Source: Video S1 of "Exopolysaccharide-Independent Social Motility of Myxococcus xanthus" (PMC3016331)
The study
M. xanthus is a rod-shaped soil bacterium that glides along its long axis using two systems, A motility (isolated cells) and S motility (usually groups, using type IV pili and exopolysaccharide, EPS). The authors compare mutants on different surfaces in a viscous medium to test what pili, EPS and the surface each contribute.

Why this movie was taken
It shows strain SW504 (ΔdifA), which has pili but makes no EPS; its A system is intact, and on agar it is classed as A+ S−. Cells settled for 10 min on untreated (unblocked) polystyrene, were overlaid with MOPS medium containing 1% methylcellulose, and were normally kept at 32°C for 1 h before recording. Single panel, greyscale, no fluorescent marker; inverted microscope, 60× objective. Images were taken every 10 s; the exported video plays at 5 frames/s (50× real time), and the file repeats frames (about 36 distinct of 139). No clock or scale bar is visible. The authors call a cell tethered when one end is attached and the body is lifted off the surface. A companion movie uses a blocked surface.

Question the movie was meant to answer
Do cells without EPS move on bare polystyrene in methylcellulose, and if so, how?

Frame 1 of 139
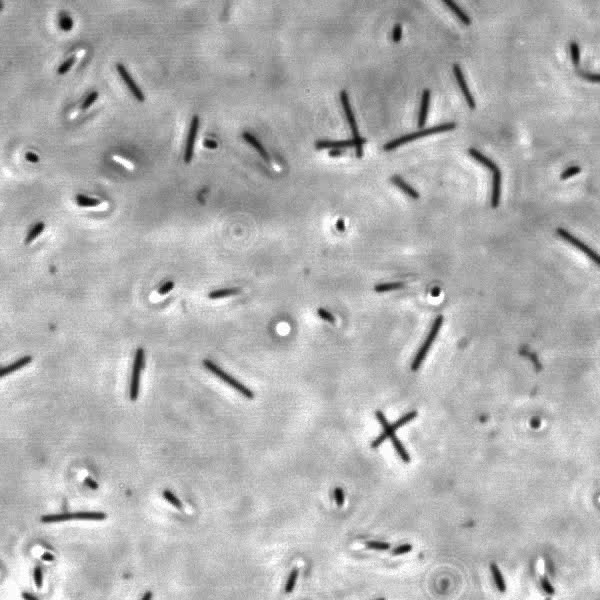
These are *Myxococcus xanthus* cells, rods that glide along their long axis. From other work, the S system works like a grapple: type IV pili extend from a pole, stick to something and retract, pulling the cell forward. EPS, the sticky polysaccharide on and between cells, is thought to anchor pili and trigger their retraction. The A system drives single cells through adhesion complexes along the body, so it needs the flank pressed to the substrate. The ΔdifA cells here have pili and an intact A system but no EPS. In 1% methylcellulose, however, A motility is reported to be inactive (PMC4731782), and cells that cannot retract pili do not move at all (PMC3158785). The question is therefore whether pili can grip bare polystyrene directly and retract against it, perhaps helped by methylcellulose.

The population is already in two postures. Some cells lie flat, in focus along their whole length as long dark rods, a few crossing or touching. Many others look tethered: they appear as short dark stubs or dots, often grading into a bright, defocused end, as expected in phase contrast when one pole sits at the focal plane and the body tilts away from it. Lacking EPS thus does not prevent attachment, and pili probably hold the tethered poles, though pili are invisible here. A single frame cannot show whether any cell is moving.

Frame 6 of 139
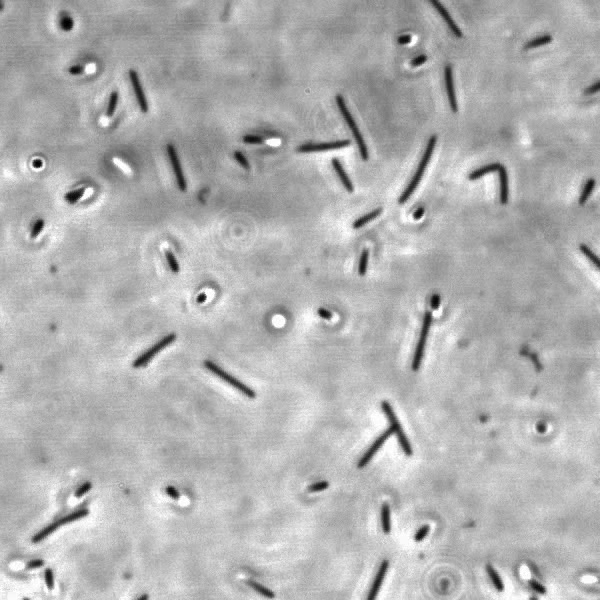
Cells without EPS do move on bare polystyrene, and within roughly 20 s they do it in both postures. Among the flat cells, one member of the crossed pair slides about a third of its length along its own axis, turning the X into a T, while its partner barely shifts. Another withdraws lengthwise from its neighbour, and a third swings to a new angle. Directions differ and some cells stay put, which argues against flow.

Tethered cells change tilt as well as place: one at the upper left goes nearly end-on, and a near-flat cell in the middle lifts one pole within one recorded step. Several tilted cells appear to travel without lying down, which the A system could not do if it needs flank contact. Pili at the attached pole, gripping plastic and retracting, are the likelier motor. Thermal wobble could explain some pivoting, but the same strain on a blocked surface, in the companion movie, lies flat and scarcely moves, so wobble alone looks too weak. Since A motility is reported inactive in methylcellulose (PMC4731782), pili probably drive the flat cells too.

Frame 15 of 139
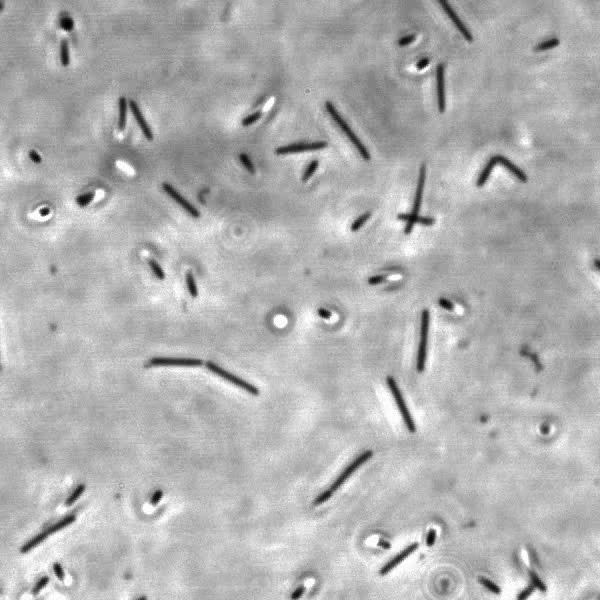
The pili-bearing, EPS-free cells keep gliding and pivoting, and some travel persistently. The flat cell that had withdrawn from the X continues the same way, leaving its partner by roughly half a body length in about 20 s. The partner, nearly still before, now slides along its own axis in a different direction. If these cells are several micrometres long, that pace is above the few micrometres per minute usual for A motility, so I favour pili gripping the plastic; with no scale bar this is tentative.

Posture is reversible. A nearly upright cell near the centre lies down beside, then across, a long neighbour, while a short-looking cell nearby tilts further up. Another flat cell swings until its pole meets its neighbour's. Unequal pulls by polar pili could cause such swings, as could loose attachment plus thermal motion. One tethered cell keeps its place and tilt throughout, so not every attachment produces travel, and bulk flow is unlikely.

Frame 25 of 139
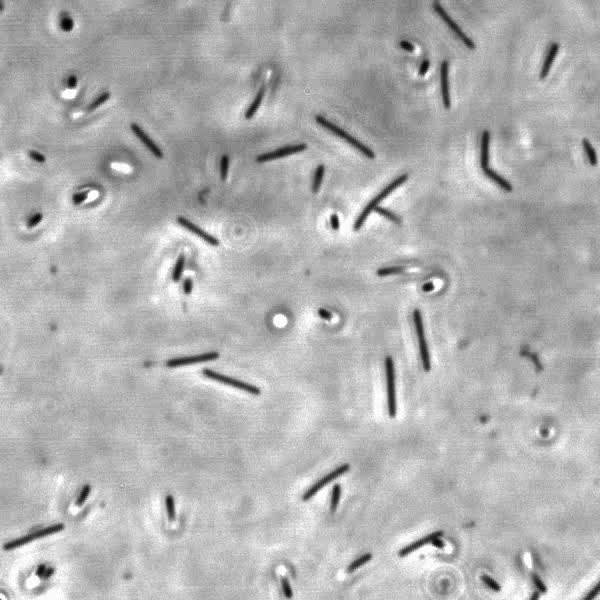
The tethered cells now give the clearest case for a pilus-type motor, because one travels without lying down. A tilted cell near the centre shifts about half a body length in a steady direction over about 20 s, rising more upright as it goes. With so little flank on the plastic, A motility is an unlikely driver; pili at the attached pole, repeatedly gripping and retracting, fit better. Another tilted cell moves in a different direction until it meets its tethered neighbour, while the fixed tethered cell again stays put, so flow is not carrying them.

Flat cells also move. The long cell of a crossed pair lays its raised end down and advances its lower pole most of a body length. An isolated flat cell travels obliquely to its axis, which suggests pulling from a pole rather than pure flank-driven gliding. Two rods joined at a pole turn like an opening hinge, perhaps unseparated sisters under uneven pulls, though passive swinging is possible.

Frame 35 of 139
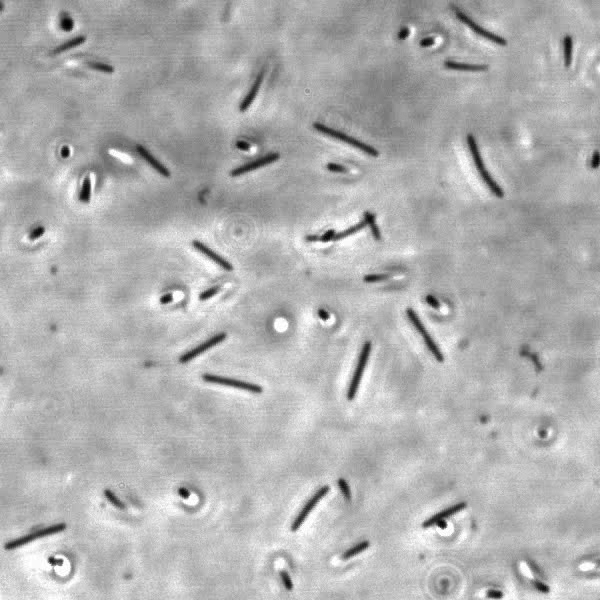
Cells without EPS are now swinging and bending as well as travelling, which suggests force acting at the poles. One flat cell left of centre first curves as one end swings aside while the other barely moves, then straightens at the new angle, as expected if pili pull one pole sideways while the rest stays attached. Another, in the upper right, pivots by nearly a right angle about one end. A flat cell below centre shifts sideways as it turns, a poor match for A-driven gliding along the axis. From other work, this strain moves sideways almost as fast as lengthwise (PMC4731782).

The long cell of the crossed pair keeps going in the same direction, moving over half a body length and bending as it passes a tethered cell, probably towed by its leading pole. The fixed tethered cell and one flat cell stay put, so flow remains unlikely, although loose pivots may be partly passive.

The "hinge" has straightened into one smooth rod, so it may be a single predivisional cell flexing at mid-body rather than two separate rods.

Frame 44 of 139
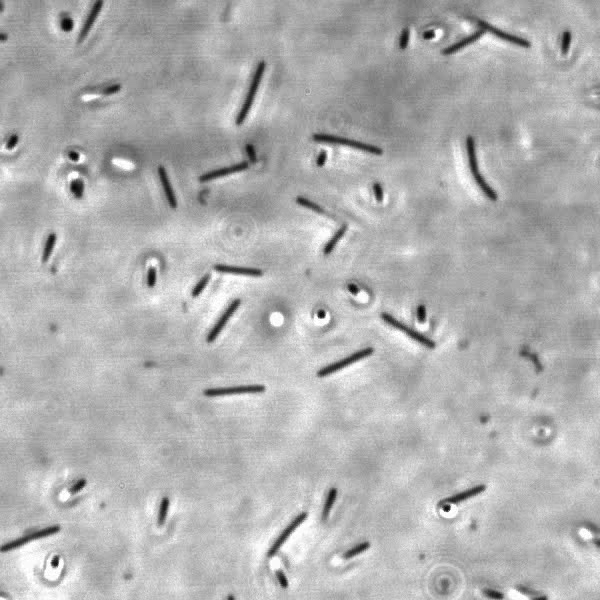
The EPS-free cells keep mixing axial travel with swinging. A flat cell below centre pivots about one nearly fixed pole by roughly 45–50° over about 20 s, turning the same way in both recorded steps. Such steady turning in thick methylcellulose favours a pull at the free pole, probably by pili, over thermal wobble. Other flat cells turn in opposite senses, so neither flow nor stage rotation explains it.

A flat cell left of centre glides more than half its length along its axis; a leading-pole pull would do this without A motility. A tilted cell right of centre travels about half a body length while becoming more upright, again favouring a polar motor.

Posture still switches both ways: a tilted cell above centre lies flat, while the long cell of the central cluster lifts one end as its two neighbours separate from it. Attachment therefore seems strongest at the poles and readily released. The fixed tethered cell keeps its place but rises nearly end-on, so a cell can stand up without travelling.

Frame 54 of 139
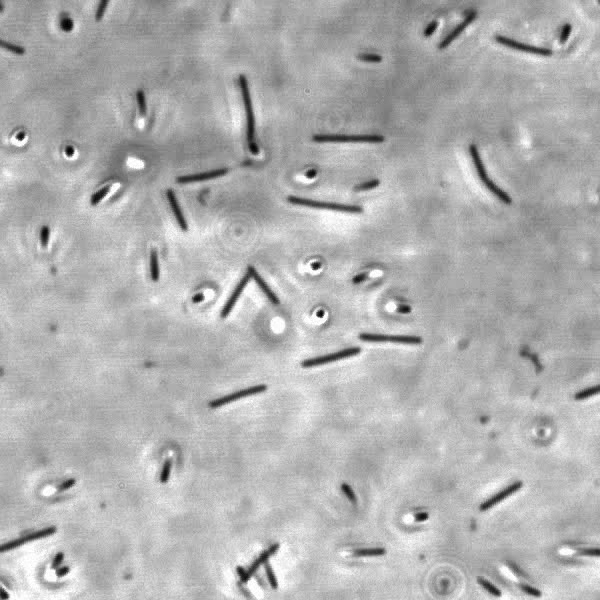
Neighbouring cells now move independently and in opposite directions, so each is probably powered by its own motor. In the lower right, a flat cell and the nearly upright cell touching its pole part: the flat one glides most of its length along its axis, while the upright one travels roughly half a body length the other way and never lies flat, though it leans over as it goes. Flow would carry both together. Pili at a leading pole fit both; the tilted cell in particular has no flank to glide on.

Left of centre, a flat cell turns the same way in both steps, by about 45–50° in all, until its pole meets that of a neighbour sliding up lengthwise. Three cells also converge near the lower edge. Such contacts may be chance: without EPS, I would not expect strong cohesion, and the pair at the upper right has already separated.

The long central cell lays its raised end down again, so lifting is readily reversible. The fixed tethered cell still stays put.

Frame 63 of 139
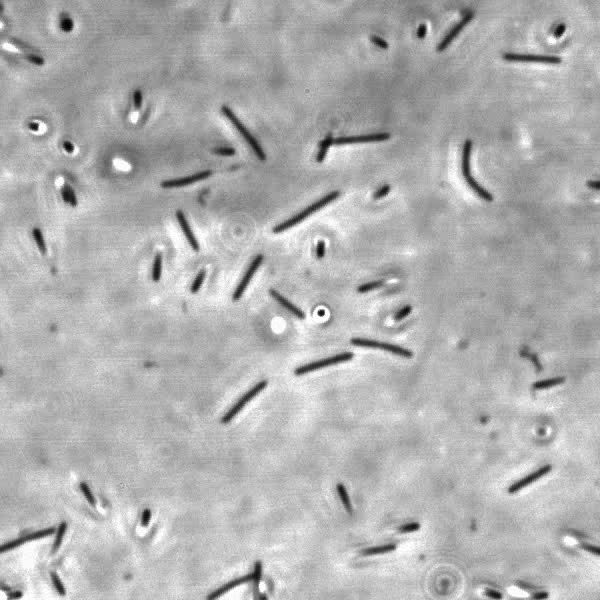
The EPS-free cells break contacts as easily as they make them, which supports my reading that such meetings are chance encounters without lasting cohesion. The two flat cells that met pole to pole left of centre part: one keeps sliding up lengthwise, while the other withdraws by over half its length along its own axis, as expected if each is towed by its own leading pole. In the lower right, the flat cell keeps gliding the same way as before, while another enters from the edge heading roughly opposite, again against flow.

Swinging persists too. The long central cell turns about 40° over roughly 20 s, in the same sense in both recorded steps, and the cell above it swings about a nearly fixed lower pole. Polar pilus pulls would explain this, though lopsided adhesion could also contribute. The curved cell at the right kinks near mid-body, so it may be predivisional or bent by opposing pulls. The fixed tethered cell holds its place and stays nearly end-on.

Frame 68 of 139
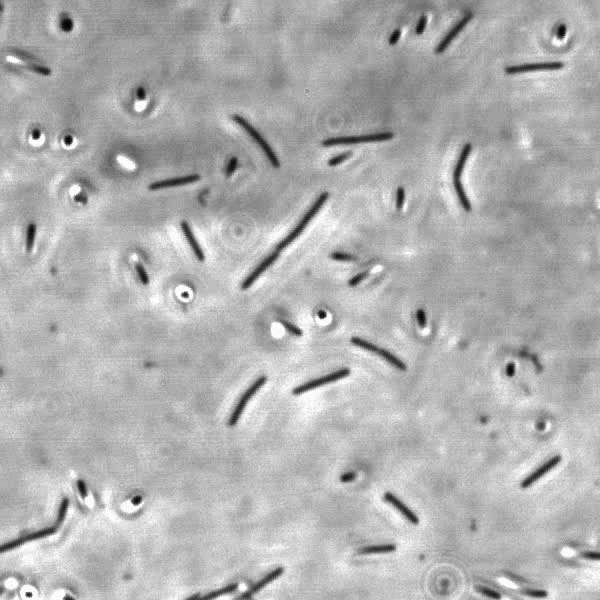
The EPS-free cells keep moving as individuals and meeting end to end. The short flat rod below the long central cell advances about a third of its length along its axis, while the long cell turns nearly 20° in the same sense as before, so their poles meet in a near-straight line. At the lower left, a rod slides along its neighbour's end until only their poles touch. Polar pulls, probably by pili, would account for both the travel and the turning.

The curved cell at the right keeps its bend of about 45°, now as two nearly equal arms meeting at mid-body. That suits the predivisional reading: a constricted septum would be a flexible point, although opposing pulls must still bend it.

Posture stays labile. The flat rod beside the fixed tethered cell raises one end, and a tilted cell left of it stands nearly upright. Several tilted cells appear displaced, some in opposite directions, while the fixed one holds its place, again against bulk flow.

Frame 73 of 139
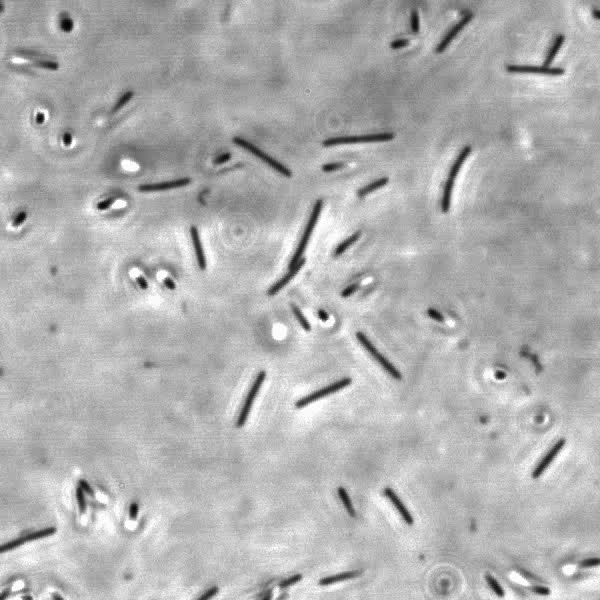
The EPS-free cells hold their contacts and shapes only briefly, so neither cohesion nor a fixed body form governs their behaviour. The central end-to-end pair slides out of line: the short rod advances and its pole now overlaps the long cell, which itself turns further. At the lower left, the short rod has already left its neighbour's pole.

Poles also seem to be pulled independently. The bent cell at the right swings its lower arm across while its upper pole barely moves, and opens into a smooth arc. The arc hides any hinge for now, so a septum and opposing pulls on an ordinary flexible rod both remain possible. Two other bent cells straighten as they turn.

Several tethered cells lower themselves, including one at the upper right now touching a flat rod. The cell left of the fixed tethered one shifts toward a tilted neighbour without lying flat, again favouring pili. The fixed one, though lowering its free end, and two flat cells hardly move from their places, arguing against flow.

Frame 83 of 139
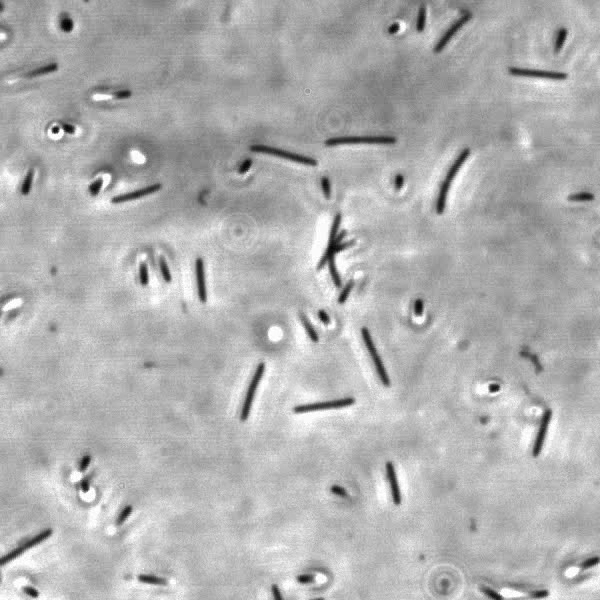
The EPS-free cells now crowd into a local cluster by independent movement rather than flow. In the centre, the short rod first slides alongside the long cell while the long cell, still flat, turns further; the pair then splays, apparently with the tilted cell from its right joining, into a fan of at least three crossing cells whose identities I cannot separate. This could be chance collision, or pili from one cell catching another's surface; whether it lasts will test my view that cohesion is weak.

Steeply tilted cells again favour a polar motor. One right of the long flat cells at the top travels steadily while standing up, and one of two near-upright cells at the upper left moves until it meets its partner, without lying flat. Two flat cells left of centre glide over half their length in different directions, probably each drawn by its own leading pole.

The arched cell at the right keeps its smooth curve without a visible hinge, while the fixed tethered cell stays put.

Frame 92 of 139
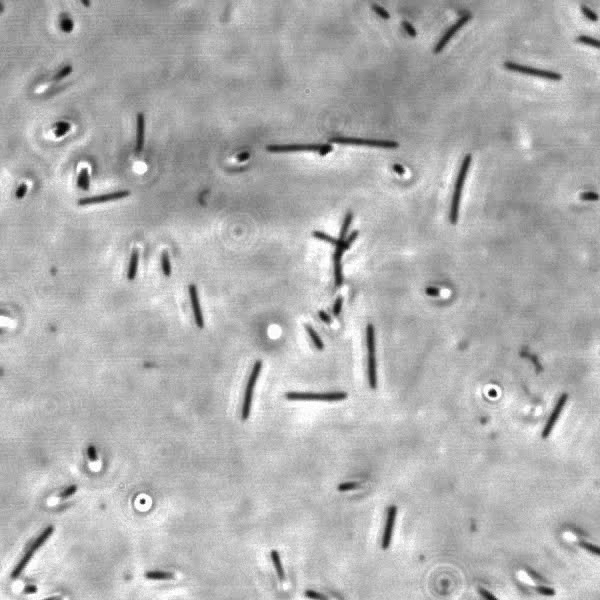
The cluster of EPS-free cells persists but is not rigid. Over about 20 s the fan opens into a cross, then into a branched group as the crossing cell shifts to one side. The cells thus stay in contact for at least this long, so chance crowding or pilus contacts between cells both remain possible; the shifting angles suggest weak bonds.

Tethered cells keep travelling without lying flat. One above the cluster moves over half a flat cell's length to the end of a gliding rod, whose own axial advance brings it to its next neighbour. Right of the cluster, a tilted cell swings about 90° in one sense around its low pole as that pole creeps along, which favours polar pulls over random wobble.

A short flat cell near the bottom advances about one body length over both steps, fast for A motility, so pili probably contribute. The arched cell straightens, so its curve was elastic. The fixed tethered cell stays put.

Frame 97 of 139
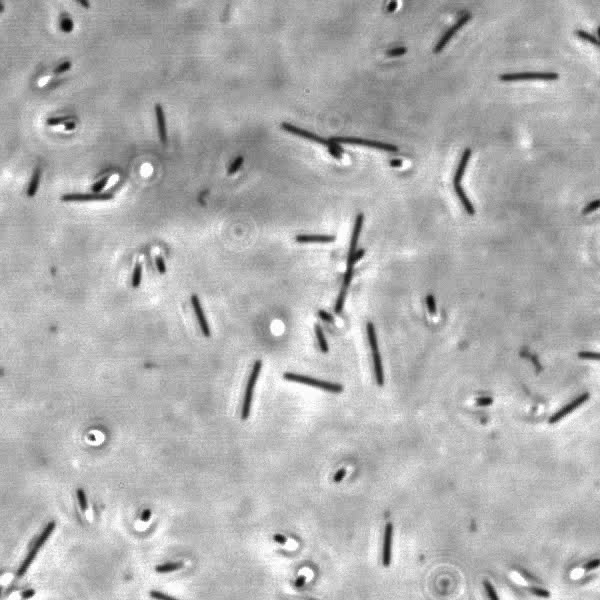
The cluster of EPS-free cells is coming apart, so contacts that outlasted one interval still prove reversible. The crossing cell withdraws roughly along its own axis and now lies flat and separate beside the group, while two of the others come into a nearly straight line, overlapping near their ends, with a tilted cell still against their side. Weak contacts overcome by each cell's own motor would explain this better than lasting cohesion.

The straightened cell at the right has folded by about 45° near mid-body again. A kink that returns to roughly the same place makes a constricted septum plausible, though uneven pulls must still bend it.

At the upper left, a flat rod slides about a third of its length one way as the tilted cell beside it moves the other, never lying flat, which again favours pili for the latter and argues against flow. The fixed tethered cell stays put, although two neighbours now crowd it.

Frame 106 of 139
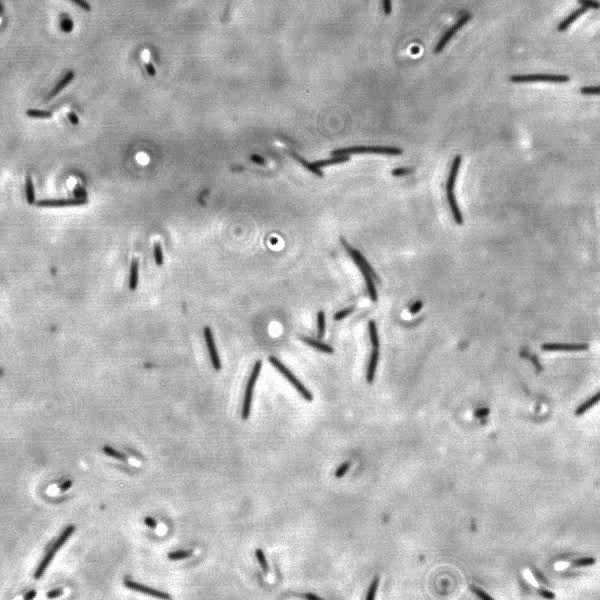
Two EPS-free cells now behave as if they have a weak point at mid-body. The folded cell at the right bends further, its lower arm swinging outward, then opens to a shallow angle about the same point. A second rod, below the central cluster, was straight but now kinks at a pale, narrow notch halfway along. This strengthens the predivisional reading: constricting septa are probably the hinges, flexed by uneven pulls on the two arms.

Lifting and travel again go together. The flat rod that had left the cluster tilts, then stands nearly on end, its attached pole ending up ahead of where the rod lay. In the upper left, what appears to be a formerly flat rod travels roughly a body length while tilted, favouring pili over A motility.

Even the fixed tethered cell changes. Crowded by two neighbours, it merges with them in view, and what is probably the same cell then lies much flatter and swings through a large angle, so its anchorage was not permanent.

Below centre, a flat cell turns about 30° in one sense over both steps beside a motionless neighbour, so flow is unlikely. The cluster's aligned rods fork, then overlap side by side in an arc, so some contact persists, but loosely.

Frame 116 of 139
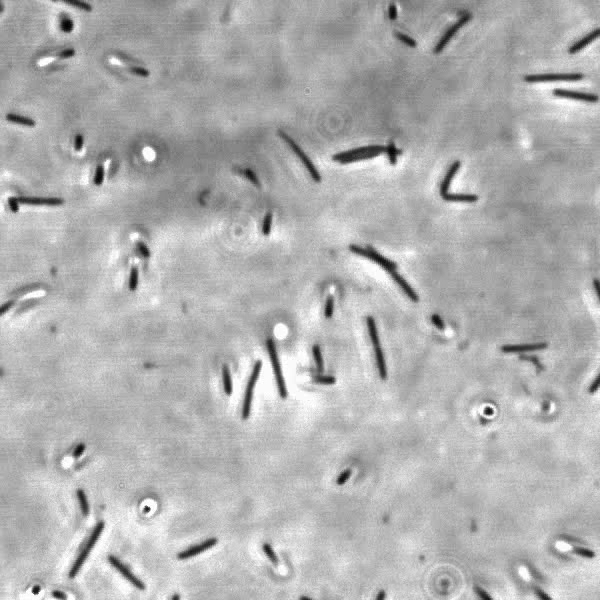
One EPS-free cell is folding almost double, the best evidence so far for a mid-body hinge and perhaps for division. The bent cell at the right closes from a shallow angle to roughly 75° in the same sense over about 20 s, mostly as its lower arm swings, with both arms nearly straight and equally long. A constricted septum would make such a hinge, with pili at the lower pole probably supplying the pull. The second notched rod straightens but keeps its pale notch halfway along.

Contacts remain loose. In the row above the cluster, one rod separates and lies flat while the other two pack side by side; the central cluster's tilted cell moves away and its paired rods slide apart lengthwise, still overlapping. No tethered cell remains at the long-occupied site below the cluster, so even that attachment has let go.

A flat rod at the lower left shifts sideways by about half its length, a poor fit for A motility, whereas one at the right glides nearly a body length axially, as a pull at the leading pole would produce. Two upper-right neighbours slide in opposite directions and some cells stay put, again against flow.

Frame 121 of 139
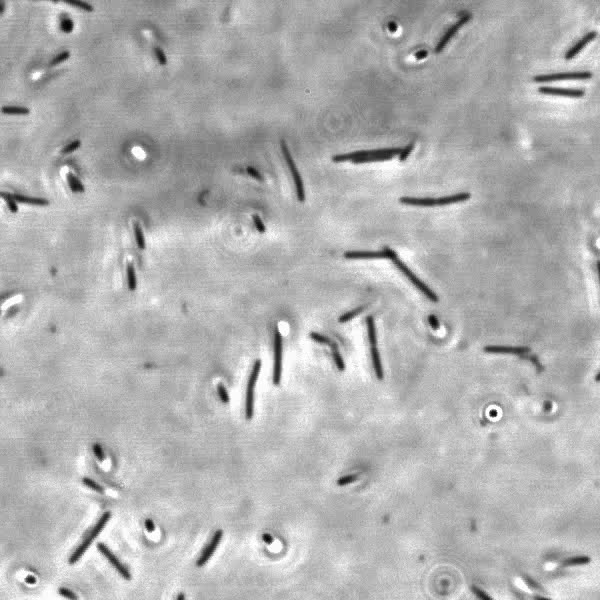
The folded EPS-free cell at the right springs from roughly 75° to nearly straight within about 10 s, strengthening the view that it has a mid-body hinge. One arm stays almost in place while the other swings out, so the first is probably held down and the second pulled by pili or released to recoil. No clear notch shows at its middle, so a septum there remains a guess. The rod below the central cluster, by contrast, does show a pale notch halfway along, with a slight bend, so it is the better candidate for a dividing cell.

The cluster's paired rods slide further apart until only their ends overlap, forming an elbow, so contact persists but yields. The parallel neighbours at the upper right slide past each other in opposite directions, and a lower-left rod advances lengthwise to its neighbour's flank. Each is probably drawn by pili at its own leading pole; flow cannot send neighbours opposite ways. A flat cell near the bottom turns by over 30°, again suggesting a polar pull.

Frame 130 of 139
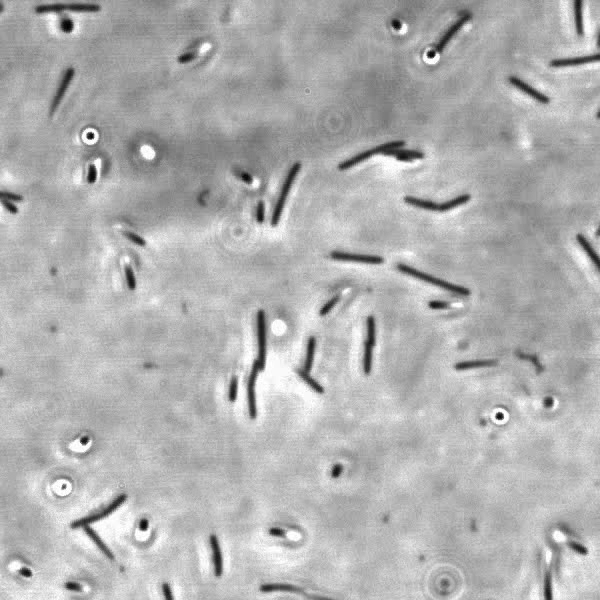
The last contact in the central cluster of EPS-free cells has now let go, strengthening the case for weak cohesion. Its two rods meet almost end to end in the elbow, then draw apart lengthwise within about 10 s, leaving a clear gap.

The hinged cell at the right straightens no further and bends again by about 40° at mid-body, as a septum would allow. The notched rod below the cluster now looks like a cell finishing division: its two equal halves, which moved as one rod with a narrow waist for over 4 min, lose the waist and become offset sideways, so they are probably sisters that have just separated.

Left of that rod, a flat cell shifts sideways as well as lengthwise into line with its neighbour, and the long rod above it turns about 40° in one sense over both steps; polar pulls, probably by pili, fit both better than A motility. At the lower left, a tilted cell travels while rising nearly end-on. The upper-right pair keeps diverging while a curved flat cell near the upper edge hardly moves, again against flow.

